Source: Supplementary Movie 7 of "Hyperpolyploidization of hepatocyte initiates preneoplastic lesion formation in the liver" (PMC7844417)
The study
The authors give young mice the liver carcinogen diethylnitrosamine (DEN) and ask how hepatocytes in different parts of the liver lobule respond. Cells from the centrilobular side (near the central vein) and the perilobular side (near the portal vein) are enriched separately by digitonin-collagenase perfusion, about 1 month after DEN treatment, and cultured.

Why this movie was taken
It belongs to the colony formation assay, in which isolated cells are kept on collagen-coated plates for up to 21 days. This movie shows perilobular hepatocytes from DEN-treated liver; a companion movie shows centrilobular ones. It is a single grey panel that looks like phase contrast, with no fluorescent marker. A black arrow points to a cell in the first frame. The printed clock runs from 00:00 to 009:08:30, most likely days:hours:minutes (about 224.5 h, roughly 30 min per distinct frame). Time since seeding and scale are not given.

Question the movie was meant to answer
What does a perilobular hepatocyte from DEN-treated liver do over days in culture, and does it form a colony?

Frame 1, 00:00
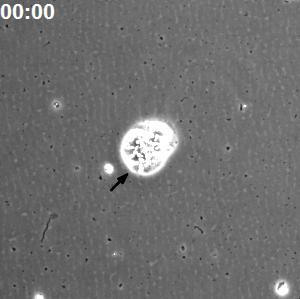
A perilobular hepatocyte, isolated from the portal side of the lobule about a month after DEN, sits alone on collagen. In the liver such a cell is a polarised, normally quiescent epithelial cell, held in a plate by neighbours and bile canaliculi, and it re-enters the cell cycle mainly when tissue is lost. DEN becomes a DNA-damaging agent only after cytochrome P450s, notably CYP2E1, activate it. That enzyme is known to be richest around the central vein, so this cell probably took less damage than a centrilobular one, though the image cannot show that. Isolation has removed its contacts and polarity, and the assay asks whether it can attach through integrins, spread, survive and divide repeatedly into a colony.

At the start the cell is still rounded and thick: it is strongly refractile in phase contrast, with a smooth edge and no clear lamella on the collagen, so adhesion has not yet flattened it. Its interior is coarsely granular, probably organelles and lipid droplets, and no nucleus can be made out. A curved line under one margin could mean two cells pressed together, or just a fold or bleb, so a single founder is not certain. The small bright sphere beside it may be a non-parenchymal cell or a dying fragment. With no other hepatocyte nearby, any colony here would have to come from this cell or pair.

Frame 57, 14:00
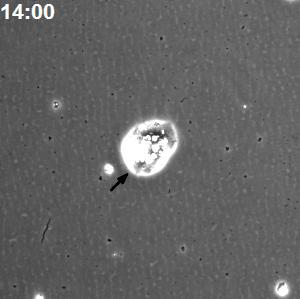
The hepatocyte is alive and remodelling its interior, but over 14 hours it neither spreads over the collagen nor divides. Its footprint hardly changes, while its smooth outline becomes angular, with a corner on the side away from the arrow. That suggests the cortex is now pulled between a few adhesion points, though no broad lamella forms. Through the first 12 hours, grey cytoplasm opens up at the periphery as the rim thins, and refractile spherules gather toward the middle. These are probably lipid droplets or vacuoles being repositioned as the cytoskeleton reorganises after isolation.

By 14:00 the part nearest the small sphere has become uniformly bright, so it is probably locally thicker. This is new since 12:00 and could be contraction, a large bleb or one partner of a pair rounding up; nothing shows mitosis. The early curved line has not persisted as a clear border, which weakens the two-cell reading without excluding it. The small sphere stays inert and unspread, which fits a dead cell or fragment.

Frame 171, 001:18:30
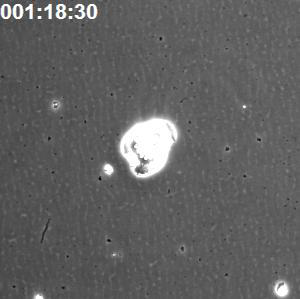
The hepatocyte contracts and thickens instead of spreading, and 42.5 hours in it has still not visibly divided. Up to about 28:00 its spherules keep changing position around a bright mass that shifts away from the small sphere. The thickening seen at 14:00 was therefore a mobile bulge, not a fixed rounded-up part of the cell.

The decisive change comes between 29:00 and 33:00. Nearly the whole body becomes strongly refractile, hiding most of the grey cytoplasm, and the margin opposite the small sphere is sharply notched at 31–32.5 h. At 34 h the side facing the sphere cuts in as well, beside a short phase-dark streak that is probably a brief foothold on the collagen.

Neither notch is stable. The first becomes shallow at 34–35.5 h and deepens again by about 38 h, while the second fills by 35.5 h and returns by 40 h, leaving a lobed outline with no broad lamella. Actomyosin tension exceeding weak adhesion could probably do this, and the wavering fits it better than a cytokinetic furrow, which would be expected to keep deepening. Two cells pulling on each other could look similar, so that reading stays open. The interior still rearranges, which argues against simple inert debris, but contraction may also be early stress or death.

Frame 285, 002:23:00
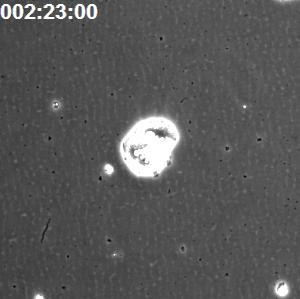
The hepatocyte, or tightly joined pair, stays contractile, makes only small local contacts and produces no visible daughter by 71 h. Shifting cortical tension probably drives the larger changes: by 47 h the margin opposite the small sphere is clearly indented, and at 50–51 h a second indentation across from it makes a waist, which shallows from 51.5 h and is gone by 57 h. Even the first, longer-lived indentation nearly smooths out at 68–70 h. Such reversals fit contraction better than completed cytokinesis, though a failed division cannot be excluded.

Between about 53.5 and 59.5 h phase-dark streaks open at the end nearest the arrow and reach the margin, leaving a few dark points at the edge. This is probably a first thin, poorly held patch of cytoplasm on the collagen, and by 60–61 h that lobe is almost uniformly bright again. The other lobe keeps a grey cytoplasmic window from 47 h onward. The two lobes therefore behave partly independently, which suits a pair, but no continuous border or nuclei confirm it.

A rounded bulge beside the small sphere at 51 h is gone half an hour later, so it is probably a bleb. The small protrusions at 70.5–71 h, at that same end and on the indented flank, are phase-dark and so more likely new footholds. Both fit a living cell.

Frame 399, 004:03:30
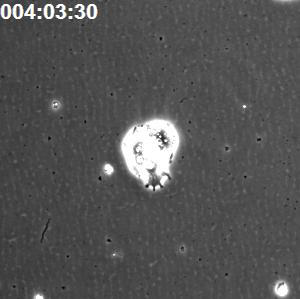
The hepatocyte, or pair, now makes its first broad attempt to spread, but only at one end and without dividing by 99.5 h. From 74 h a thin, phase-dark fan, probably a lamella driven by actin polymerisation, grows from the end beside the indented margin. By 76.5 h it has stretched away on a narrowing stalk and the footprint is about a fifth larger than at 73 h. One half-hour frame later, at 77 h, the fan is gone and the body is compact. So sudden a recoil suggests that adhesions at the tip let go while the stalk was under tension, and not that the lamella slowly dissolved.

The cell keeps testing the same end: small dark tips appear at 78.5–79.5 h and 83–85 h and are withdrawn each time. From about 89 h a protrusion widens, and by 91–92 h it carries dark radial ribs ending in points, still present at 99.5 h. These are probably actin bundles or retraction folds held at adhesion sites, suggesting firmer but still local grip. A second small foothold shows on the indented flank near 97.5 h, while the rest of the body stays thick.

Repeated, directed protrusion is strong evidence of a living cell. Granular windows come and go in both lobes, leaving the cell number unresolved.

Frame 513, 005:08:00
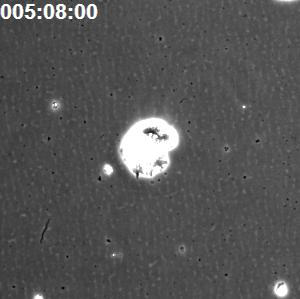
The hepatocyte, or pair, loses its local foothold and contracts again, with no visible division by 128 h. The fan narrows to a point at 104 h and is small by 109 h. A second thin patch then opens on the flank facing the small sphere, darkest at 113–113.5 h, while several short ribs still hold the end. That patch fades by 114.5 h as a smooth bulge swells from the same flank, lasting to about 116.5 h. Pressure from a contracting cortex, released where the edge had let go, could explain this order, though the bulge could also be a thick, slow protrusion.

Between 117 and 118.5 h the end pulls away and most of the body becomes strongly refractile. Dark specks stay behind on the collagen where the rib tips had been. They are probably adhesion remnants or torn-off membrane, although plate debris once covered by the cell remains possible. Contractile tension probably outpaced weak or short-lived adhesions, so the firmer grip suggested earlier did not last.

By 128 h short ribs reappear at the same end, now also nearer the small sphere, so the cell is still alive and testing the collagen. The lobe away from this end keeps its grey window throughout, and a notch deepens between the lobes where a dark streak met the margin at 118.5 h. This could be a cell–cell border or a fold; cell number remains unresolved.

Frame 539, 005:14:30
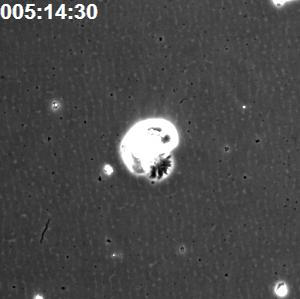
The hepatocyte, or pair, shifts its spreading effort from one foothold to another within about six hours, still without a visible division by 134.5 h. From 128 to 130 h the corner nearest the small sphere darkens and pushes out to a ribbed point. By 131 h it has pulled back, leaving a paler grey patch inside a smooth edge, while a phase-dark area opens beside the notch. That area enlarges through 133.5 h, then bulges outward and breaks into thick radial ribs by 134.5 h.

The dark area is probably thin cytoplasm flattened onto collagen, with ribs formed by actin bundles or by folds as the lamella is pulled back against its adhesions. Competition for a limited pool of actin or membrane could explain the switch, but two independent edges would look similar.

The far lobe's grey window, steady until 133.5 h, shrinks and splits by 134.5 h, so its thickness is changing too. Protrusion stops at the notch, which fits a cell border without proving one.

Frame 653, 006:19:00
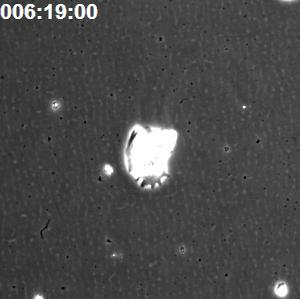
The hepatocyte, or pair, opens its widest lamella so far, then heaves one whole lobe out and draws it back, with no lasting daughter separation by 163 h. The ribbed lamella widens through 139–146 h and a thin flank opens on the side facing the small sphere, so by 149 h a skirt borders both sides of the thick body. This probably reflects actin-driven protrusion with more adhesion sites.

From 147.5 h the far lobe loses its grey window and swells beyond the former outline. By 149 h two bright masses meet at a waist, and by 150.5–151.5 h the outer one is joined by a narrower neck and stretches sideways. It is pulled in again from 152 h, and by 155 h the body is one compact mass. Mitotic rounding or a failed cytokinesis could produce a waist, but no chromosomes or new border can be seen. The lobe also changes shape every half hour, which fits a part of the cell that has lost its grip and is being squeezed out by cortical contraction, or one of two attached cells moving over the other.

The footprint then shrinks by roughly a seventh, and by 163 h the body is angular and the broad skirt is a short ribbed fringe. The thin flank near the small sphere persists, so some grip probably remains. The skirt had passed the notch, weakening the earlier suggestion that a cell border stopped protrusion there.

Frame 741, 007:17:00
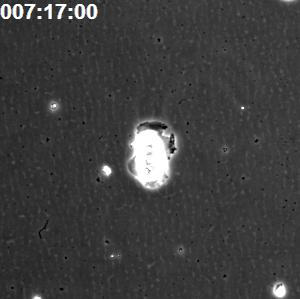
The hepatocyte, or pair, moves its spreading to the opposite end of the body, again without a visible division by 185 h. A bulge of the thick body at the flank away from the small sphere at 163.5–164.5 h is quickly drawn in. By 166–167 h dark protrusions emerge at the end away from the ribbed fringe. One throws out a narrow fan at 170.5 h that is almost gone at 171 h, so first contacts there are fragile too. By 174 h the end carries a curved lamella, joined by a ribbed one on the flank facing away from the small sphere. Both last to 185 h, so adhesion there is probably holding for longer.

The old fringe narrows as the new end becomes established: it shrinks from about 169 h, is drawn to a spike by 172 h and is nearly gone by 182 h. New actin-driven protrusion at one end with retraction at the other resembles a change of front–rear polarity, but the body stays in place instead of migrating. Toward the small sphere, a smooth thin loop stands clear by about 180 h where a pale strip of the old thin flank had remained, so it is more likely membrane left out as the body narrows than a new bleb.

The thick body is now one oval without a waist, so the two masses at 149 h probably reflected transient contraction rather than completed cytokinesis. Shifting interior windows show no identifiable nuclei.

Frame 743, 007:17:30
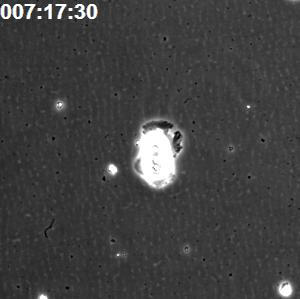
The hepatocyte, or pair, holds its new footholds over this half hour and stays in place, with no division by 185.5 h. Debris and small sphere shift together with the cell, so the displacement is the stage or plate, not migration. The curved lamella at the end keeps its extent, while the one on the flank facing away from the small sphere becomes broader and more ragged, its phase-dark area filling in toward the body. Thin cytoplasm there is probably being remodelled by actin within half an hour, even though the adhesions beneath last for hours.

The thin loop facing the small sphere persists with a slightly smoother outline. A bleb usually retracts within minutes, so its survival since about 180 h favours membrane left out or weakly attached. Small ring-like outlines now show in the thick body. They could be vacuoles, droplets or a nucleus, but are too small and changeable to identify or count.

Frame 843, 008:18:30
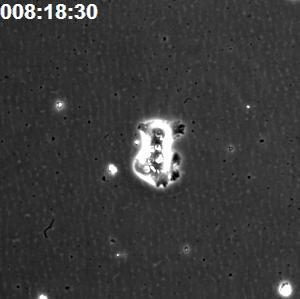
The hepatocyte, or pair, goes through another full contraction and re-spreading cycle, with no separated daughter by 210.5 h. The lamellae at the end and flank merge by 190 h into a ruffled skirt. The flank facing the small sphere draws in from about 191 h, and between 192 and 192.5 h the skirt on the other flank collapses, leaving a bright body with a waist. The end lobe then bulges sideways at 193.5 h and again at 194.5–195 h, each time being drawn back. The adhesions there were therefore less durable than I suggested; contractile tension probably pulled most of them loose. A bright particle stays beside the waist, perhaps shed membrane or debris.

From about 196 h both corners of that end hold small footholds, one becoming ribbed. New ribbed patches grow at the opposite end, where the old fringe was, and on the nearby flank, so grip is now spread around the body instead of polarised.

The body flattens as this grip spreads: its strongly refractile share falls from about half at 196 h to about a quarter by 208 h. Granular grey cytoplasm opens in both lobes and joins through the lasting waist by 206 h. This argues against completed cytokinesis and weakens the idea of a cell border there, favouring one cell. A ring-like outline in the end lobe from about 200 h could be a nucleus, but a vacuole or droplet is not excluded.

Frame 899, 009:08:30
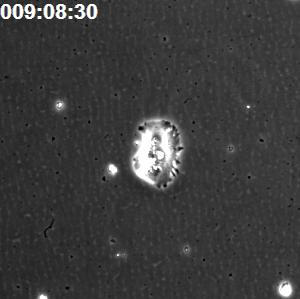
The hepatocyte, or pair, ends the movie alive and better spread along one flank, but still without a separated daughter or colony at 224.5 h. On the flank facing away from the small sphere, separate footholds multiply from 213 h, and by 217.5 h a ribbed lamella bridges the gap between them. Its middle stretches into a stalked fan at 219–221 h, when the footprint is about 40% larger than at the start, then draws back by 222 h. The body thickens and brightens again at 223–224 h, but this time the edge holds: by 224.5 h a continuous skirt with short ribs lines this flank and the grey interior is reopening. Many small adhesions probably now share the contractile load that pulled single fans loose, though earlier skirts collapsed within hours. The sphere-facing flank stays thick and smooth, so spreading remains lopsided.

One oval outline with ring-like detail inside it is clear near the end until 223 h and is visible again at 224.5 h. It resembles the nuclei of the flattened cells in the companion centrilobular movie, so it is probably a nucleus, although a vacuole is possible. Only one is seen, but refractile globules could hide another. Survival and motility without proliferation could reflect quiescence, a DNA-damage checkpoint or culture stress. The movie cannot distinguish these, speak for other perilobular cells, or exclude later division within the 21-day assay.

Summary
A hepatocyte taken out of its plate loses its neighbours and polarity. To survive and grow on collagen it must balance actin-driven protrusion and integrin adhesion against actomyosin tension. These molecules are inferred, since phase contrast shows only shape and thickness. This perilobular cell, or tight pair, stayed rounded and thick at first, rearranging its granular interior without spreading (0–28 h). It then contracted and became lobed (29–71 h), with only a small thin patch at one end at 53.5–59.5 h. The first broad fan grew from 74 h and recoiled between 76.5 and 77 h. Later footholds repeatedly formed and failed. One end held ribs from about 91 h but withdrew by 118.5 h. A ribbed lamella opened at 131–134.5 h and became a broad skirt by 149 h, while one lobe heaved out and was drawn back at 147.5–155 h. Spreading moved to the opposite end by 174–185 h and collapsed between 192 and 192.5 h. From about 196 h footholds formed around the body, which flattened, and by 224.5 h a ribbed skirt lined one flank. The cell stayed in place throughout, and no separated daughter appeared.

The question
This hepatocyte survives for about 9.4 days, remodels itself and spreads slowly and incompletely, but forms no colony. The movie answers clearly for this cell over this period: the frames at 00:00, 002:23:00, 005:14:30, 007:17:00 and 009:08:30 each show one compact body, and the waists that formed did not yield separate daughters. The companion movie shows what success looks like. There the marked centrilobular cell has a ribbed foothold by 6 h and keeps it for about 16 h, is spread on several sides by about 25 h, shows several nuclei with internal borders by 57 h, and is part of a large colony by the end, though clumps of other cells touch it. The answer is only partial for the wider question. Late on, one probable nucleus can be seen here, but others may be hidden, so one founder or two, and nuclear division without cytokinesis, remain open. One cell on each side cannot represent its zone, show an effect of DEN without an untreated control, or exclude division later in the 21-day assay.

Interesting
First, spreading came in cycles lasting hours to days, with footholds changing sides, and two large collapses each took no more than half an hour. Such speed suggests adhesions giving way under tension. Contractility may outpace adhesion maturation, or integrin engagement may be weak; the companion cell's early, lasting foothold would fit a difference in adhesion, but only as a comparison of two cells. I am confident of the cycles, but not of the cause. Imaging paxillin and F-actin, with mild ROCK or myosin inhibition or denser collagen, would test it.

Second, the cell flattened only after about 196 h, when footholds became distributed: its strongly refractile share fell from about half to about a sixth by 216–220 h. This could be late recovery from isolation, deposition of its own matrix, or partial dedifferentiation. I am moderately sure of the change, though the earlier collapses and the renewed thickening at 223–224 h make its permanence doubtful. Longer imaging with fibronectin, albumin and HNF4α staining would help.

Third, waists formed at 50–51, 148–152 and 192 h. The first two were reversed within hours; the third filled slowly and had continuous cytoplasm through it by 206 h. Contraction seems likeliest, but failed cytokinesis is possible, and hepatocytes are known to become binucleate this way (PMC3485502). My confidence in that alternative is low. Live H2B and membrane reporters, EdU and measurement of DNA content would decide it and settle cell number.

